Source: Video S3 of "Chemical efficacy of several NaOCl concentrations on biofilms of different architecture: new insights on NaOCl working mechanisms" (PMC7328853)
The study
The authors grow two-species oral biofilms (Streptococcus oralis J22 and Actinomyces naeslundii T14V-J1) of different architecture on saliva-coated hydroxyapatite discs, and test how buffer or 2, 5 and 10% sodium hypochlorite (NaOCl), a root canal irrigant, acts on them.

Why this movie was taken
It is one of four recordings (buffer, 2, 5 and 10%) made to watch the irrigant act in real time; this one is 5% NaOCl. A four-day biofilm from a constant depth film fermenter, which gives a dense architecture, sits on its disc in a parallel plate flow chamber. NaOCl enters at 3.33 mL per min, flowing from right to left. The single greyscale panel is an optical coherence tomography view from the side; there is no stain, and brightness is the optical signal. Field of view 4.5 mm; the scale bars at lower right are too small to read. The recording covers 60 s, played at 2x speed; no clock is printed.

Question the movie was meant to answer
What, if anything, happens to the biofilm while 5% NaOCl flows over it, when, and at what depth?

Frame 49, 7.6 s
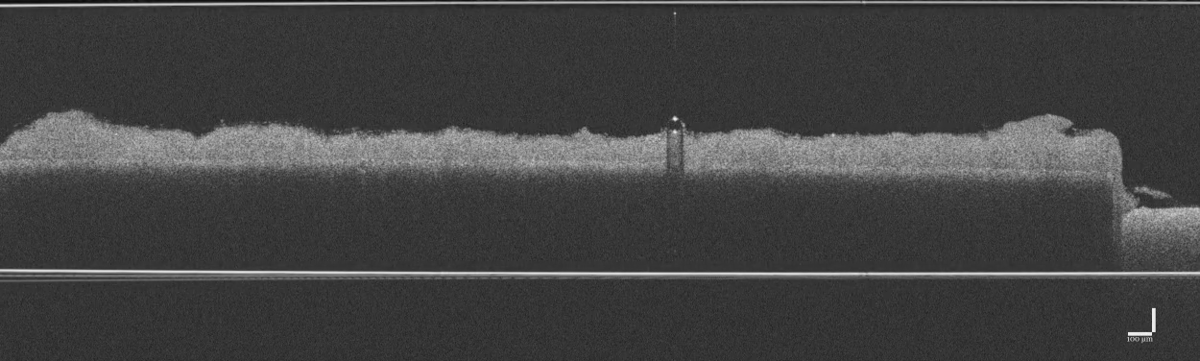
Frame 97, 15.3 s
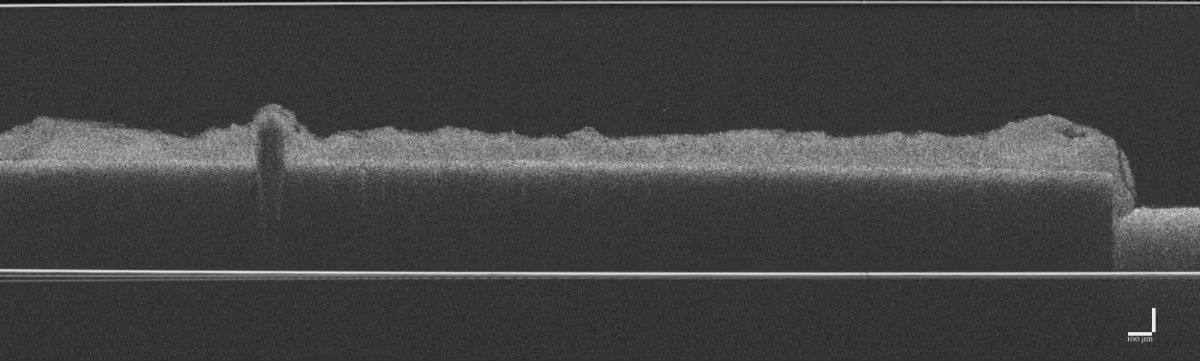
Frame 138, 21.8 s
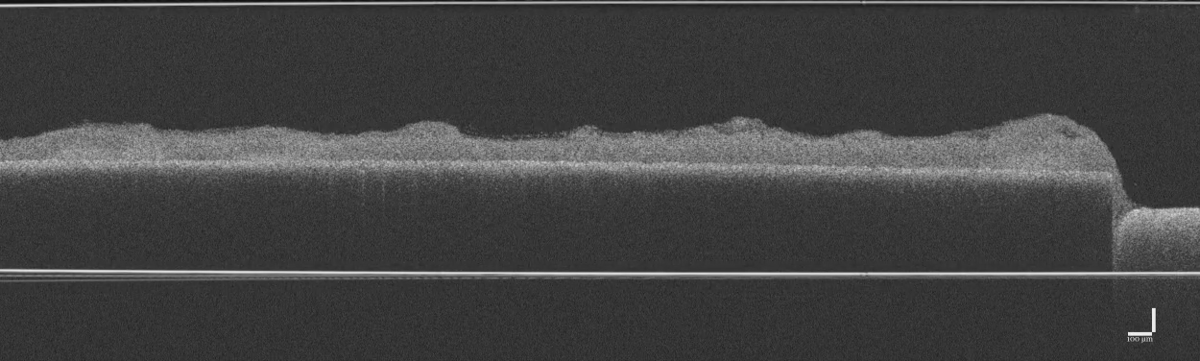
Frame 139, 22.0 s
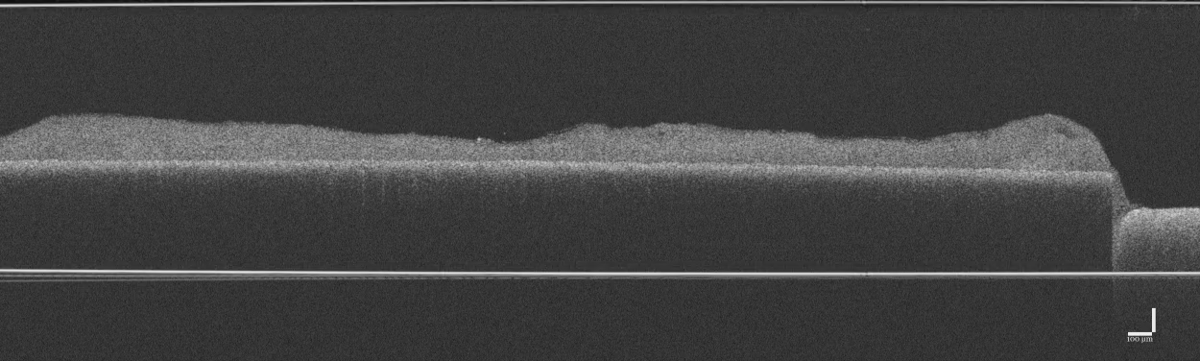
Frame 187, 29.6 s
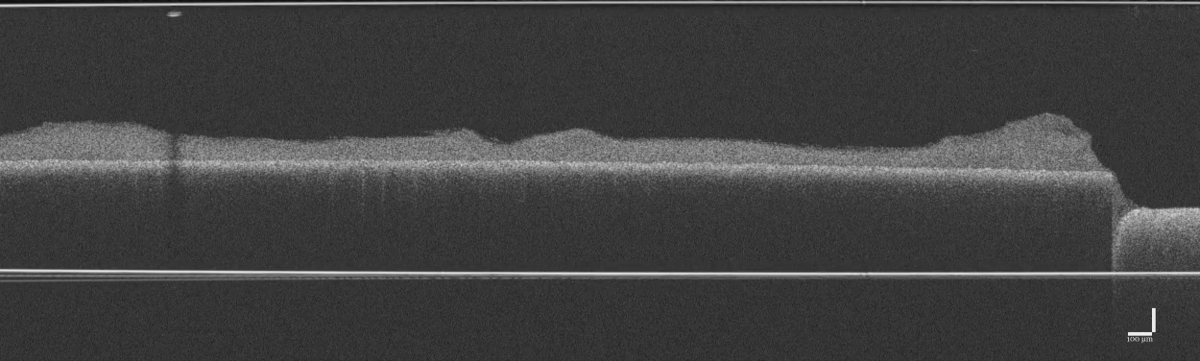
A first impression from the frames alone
The surviving stump sits where a small bump was already fixed by about 5 s. Frames: a small bump visible at mid-disc by about 5-7 s stays at almost the same place along the disc through 20.5 s, while a neighbouring crest creeps. A broad swell occupies this place after the first cut. A fixed crest is seen there again from about 29 s, and the final stump stands there at 60 s. The notes mention a stationary bump and a stationary crest separately but do not link them to the remnant. Inference: a column running through the depth, anchored to the disc or locally more cohesive, was present before most of the damage. Softened biofilm flowed over or around it. Survival may therefore be set by local structure, not by chance, and might be predicted from the intact biofilm. The first cut interrupts continuity, so identity across it is inferred from position.

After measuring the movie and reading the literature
Surviving biofilm stump grew out of a motionless column
In one bleach-treated dental biofilm, the isolated mid-disc stump left after a minute stands exactly where a small fixed bump sat over a narrow, unusually motionless column from early in the recording, but most early fixed bumps in this and the other bleach movies did not survive.

Limits first. This is one stump in one optical section. Column strength, matrix content, three-dimensional shape and disc relief below it cannot be tested, and there is no second 5% disc. The wider idea, that remnants can be foretold from the intact biofilm, failed the checks available: only 1 of 8 starting crests in this movie has a remnant within 20 px at the end (2 of 8 within 40 px), and 0 of 2 other bleach movies support it.

The narrower observation holds. The bump is there in frame 1, and its crest stays within about 14 px (50 um) for the whole movie. It is a straight line in the surface kymograph while crests on both sides bend downstream from about frame 80. The recording jumps at frames 138/139, but disc speckle registers at zero shift, so the position match is not a stage artefact.

Position alone is weak evidence: until about frame 60 nearly every crest is fixed, and this one is neither tall nor thick. The stronger evidence lies beneath it. I measured how well speckle close to the disc repeats between frames. The column at the stump ranks first of 29 in 9 of 12 windows before the jump and in 5 of 5 sampled after it. The gap grows as the rest softens: 0.82 against a median of 0.56 at frames 60-80, 0.78 against 0.18 at 126-136, 0.66 against 0.02 after the jump. Three windows go to other columns, which did not survive. Higher up, the column stands out only from frame 111. Speckle carries over the first jump near the base (0.57, at most 0.49 elsewhere) but not at 16 px, and mostly not over longer gaps. So continuity of place is seen; continuity of material is inferred.

The best reading is a narrow pinned core. Softened biofilm slid past and piled over it, making the broad swell, and later left it exposed. Stronger matrix, better attachment, a disc irregularity, slower penetration and out-of-plane support remain open.

Against a general rule: the left mass was also static near its base but was cleared; without the stump, early persistence predicts clearing time weakly and inconsistently; the remnant at x 951 has no matching early crest. The 2% and 10% movies are imperfect replicates. Buffer shows uniform persistence and no removal.

The source paper reports only bubbles from these movies, and none of its six figures follows a site. The nearest known work shows matrix-rich strongholds surviving a bubble in Pseudomonas (PMC5460265). What is left as new is a single example under hypochlorite. The next test is replicate volumetric OCT, ranking columns by early persistence before looking at the outcome.

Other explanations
(1) Chance: a moving lump stopped at the old bump site. Against: the static base at x 571-574 already ranks first of 29 in most pre-cut windows and in all sampled post-cut ones. For: long-gap speckle identity is mostly not shown. About 8%.
(2) Disc irregularity or hydroxyapatite grain holding the biofilm. The disc line looks continuous, but relief under the stump cannot be measured since the stump never leaves. About 25% as the cause of the pinning; compatible with a pinned core.
(3) Static disc signal leaking into the base band. Against: elsewhere the same band falls to about 0.02 after the cut over an equally bright disc. About 5%.
(4) Out-of-plane aggregate supporting the slice. Untestable in one section; compatible with the main reading.
(5) Slower chemical penetration of a dense aggregate rather than greater strength. Not separable here.
(6) Bubble shielding. The mid-disc bubble of frames about 40-56 sits near x 675, not 573. About 2%.

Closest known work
PMC5460265 (opened in passages; nearest): Pseudomonas aeruginosa monolayer biofilms scraped by an air bubble; the prior matrix distribution correlates with what remains, and matrix-rich places act as 'strongholds'. Same: hidden local structure present beforehand decides what survives. Differs: that paper tests the link with a stain; here there is no stain, the insult is hypochlorite plus flow, the biofilm is thick and oral, and it is a live side view.
PMC9325035 (opened in passages): same laboratory, real-time OCT of 2% and 5% NaOCl; coherent and disrupted layers, expansion, viscous-fluid-like change. Differs: layer totals; the passages read follow no local site.
PMC7328852 (opened in passages): static 2% NaOCl, remaining-biofilm structure; no site tracking in the passages read.
PMC8919025 (search hit only): review of OCT speckle as signal.
Left as new: one example, under hypochlorite flow, in which OCT speckle persistence picks out the later stump although its height does not.

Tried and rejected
Saturated surface display and misplaced crops. Block-matching velocities are edge-affected; used only qualitatively. Early persistence and long-lag tests kept horizontal layering; redone with layer-parallel filtering. The raw correlation of persistence with clearing time (0.63, frames 60-80) was rejected: 0.29 after detrending and 0.08 without the stump. The claim that the column was static through its whole depth from the start was dropped: above the base it stands out only from frame 111. Claiming the core was present before treatment was dropped because NaOCl arrival is unmarked. Nine title/abstract searches found no report of local remnant prediction under NaOCl.

